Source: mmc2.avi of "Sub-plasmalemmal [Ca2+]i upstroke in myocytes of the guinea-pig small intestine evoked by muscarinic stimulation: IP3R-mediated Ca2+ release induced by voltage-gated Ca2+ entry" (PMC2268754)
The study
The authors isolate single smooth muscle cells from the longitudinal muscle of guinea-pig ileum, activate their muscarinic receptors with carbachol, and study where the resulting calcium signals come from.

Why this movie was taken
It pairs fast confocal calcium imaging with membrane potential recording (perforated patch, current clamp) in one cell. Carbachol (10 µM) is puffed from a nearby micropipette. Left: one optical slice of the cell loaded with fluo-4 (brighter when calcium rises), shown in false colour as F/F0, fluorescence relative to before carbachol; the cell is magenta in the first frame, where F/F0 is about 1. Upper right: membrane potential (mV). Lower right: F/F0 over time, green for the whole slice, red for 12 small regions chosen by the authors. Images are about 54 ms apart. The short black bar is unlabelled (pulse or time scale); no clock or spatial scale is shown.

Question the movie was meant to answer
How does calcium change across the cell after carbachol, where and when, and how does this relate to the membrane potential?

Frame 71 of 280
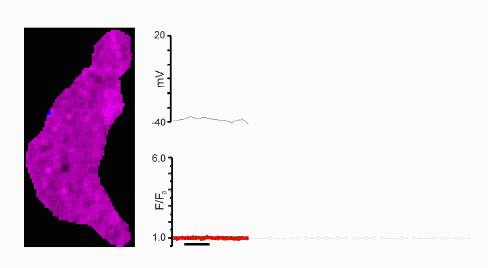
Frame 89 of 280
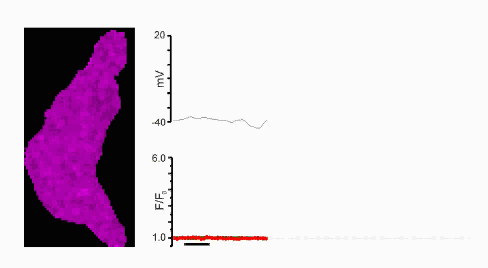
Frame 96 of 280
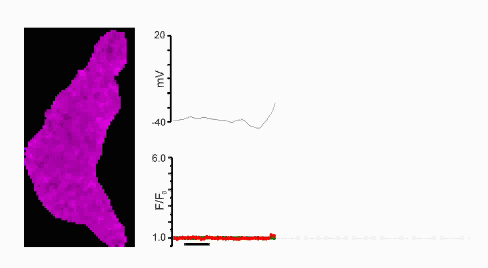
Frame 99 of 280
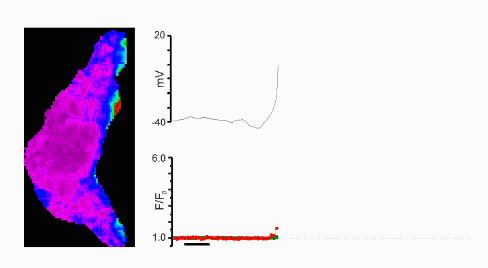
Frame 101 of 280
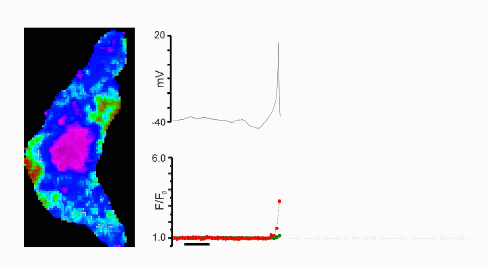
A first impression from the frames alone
One peripheral site discharges before depolarization, during a small hyperpolarization, then leads the spike-linked rise. Frames and notes: the bulge brightens briefly at about -40 mV (frame 69, fading at 71). The membrane then sinks to about -45 mV before the depolarizing ramp. The same site brightens again on that ramp (94-96) and is the hottest point of the first upstroke (99-101). Established: local reticulum release can open BK channels in this muscle. Inference: the bulge is a privileged release unit that M3-IP3 signalling may reach before cation current dominates, and that later amplifies L-type entry. A pipette facing this side, or a spontaneous spark site unrelated to carbachol, could also explain the repeated lead. One hyperpolarization in one cell does not prove the voltage link.

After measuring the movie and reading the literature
A calcium flash and voltage dip before drug
In one gut muscle cell, two edge spots flashed with calcium as the membrane dipped about 6 millivolts, but both flashes came before the drug puff began, so they were probably spontaneous, and one of the two spots later led three of five drug-driven spikes.

The test that would settle cause cannot be run: there is one cell, with no blocker and no long drug-free record. Two tests that could be run came out partly against the finding. The bulge clearly leads the ramp in 3 of 5 spikes, not all, and 4 calcium jumps at the bulge between mmc1 spikes were not followed by a consistent voltage dip.

The flash itself is real. At frame 69 a patch on the bulge brightens by a box-averaged dF/F of 1.28, while the 26 earlier images never exceed 0.35, and most of it is gone one image later. The membrane, between -37 and -41 mV until then, starts falling within the same image and reaches -44.7 mV, the largest pre-drug fall. A second flash, missed by the first reader, appears on the lower-left margin at frames 76-78. So the dip goes with two sites, not one.

Timing changes the interpretation. Fig. 1C places the start of carbachol about 190 ms after the first flash and just after the second. Both flashes therefore precede the drug, and the M3-IP3 reading fails unless the pipette leaked or the published timing is wrong. Priming by the first puff some 14 s earlier is possible.

The bulge does return as an early site. It ranks first on the ramp before main spike 1 (frames 94-99) and in one or more ramp images before mmc1 spikes 1 and 2. mmc1 spike 3 is mixed, and main spike 2 starts elsewhere. It is clearly hottest at only 2 of 5 peaks, and its rank at frame 101 depends on the filter. At frame 99 line-by-line scanning probably exaggerates the right-hand lead, although the bulge exceeds the rest of that margin. My colour inversion overestimates high values, and the reference changes at frame 89, so I rely on ranks within images.

Spontaneous release at a site later recruited during spikes is the likeliest account. The BK link is inferred, about even odds. The nearest paper I opened is the source itself: it outlines the bulge, reports constant initiation sites and cites spontaneous frequent discharge sites and spark-driven hyperpolarization. It plots the dip, but I found no mention of the flashes in the passages read. What remains new is small: two undescribed flashes in one cell, one at a known initiation site.

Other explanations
1. M3-IP3 release by the 600-ms puff (first reader): about 4%. Against: 2 of 2 flashes precede the plotted pulse. Survives only with a leak or a timing error over 3 images.
2. Priming by the 60-ms puff some 14 s earlier: about 20%. For: no flash seen in mmc1's baseline. Against: both traces are back at baseline in Fig. 1A, and the mmc1 baseline is too short to compare.
3. Flash and dip coincide by chance, or the dip has another current: about 50%. For: one pair, and 4 mmc1 jumps without a consistent dip.
4. Pipette side explains the ramp lead: about 10%. Its position is not given; it cannot explain pre-drug flashes on opposite margins.
5. Raster timing exaggerates the right margin: about 60% that it contributes to frame 99, under 10% that it explains the bulge. For: the frame-99 rise climbs left to right (column medians 0.16-0.34 over the left half to 2.57). Against: bulge 2.97 against 0.84-1.76 elsewhere on the right margin. Scan-direction test inconclusive.
6. Noise, movement or reference artefact for the flashes: under 3%. The reference change does limit comparison across frame 89.

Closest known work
PMC2268754 (opened) is nearest: same cell, constant initiation sites, and citation of spontaneous frequent discharge sites in intestinal muscle. Left as new: two undescribed pre-drug flashes, one at an outlined initiation site, with a coincident dip.
PMC3170618 (passages): spontaneous sparks at discrete sites lasting about one frame, and the spark-BK model; gerbil artery, no voltage in the passages read.
PMC2638024 (passages): repeated sparks at one site in retinal arteriole myocytes; no paired voltage in the passages read.
PMC12717227 (passages): bladder review of depolarization-evoked spark hot spots and BK-RyR coupling; different tissue and receptor.
PMC3536748, PMC6721949 (abstracts only): spark-BK coupling in vascular muscle.
PMC2217224: not available. The older Gordienko/Bolton papers were not opened; known only through the source's citations.

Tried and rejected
Black bar as pulse: rejected from Fig. 1C.
Single privileged site: rejected, 2 flashes at 2 sites; the lower-left site does not lead ramps.
Bulge leads every spike: rejected, clearly 3 of 5. The bulge is not the hottest site at every peak (2 of 5 clearly). Its high ring percentile in a check used the maximum within a box around the site and is weaker evidence than the ranks.
Bulge jumps followed by dips in mmc1: no consistent effect in 4 jumps; correlation likewise.
Flash at the smaller dip near image 21: none in this slice. The a check version was spoiled by missing values; the a check mmc1 baseline count was spoiled by mask-edge pixels and is not used.
Scan direction from texture: inconclusive.

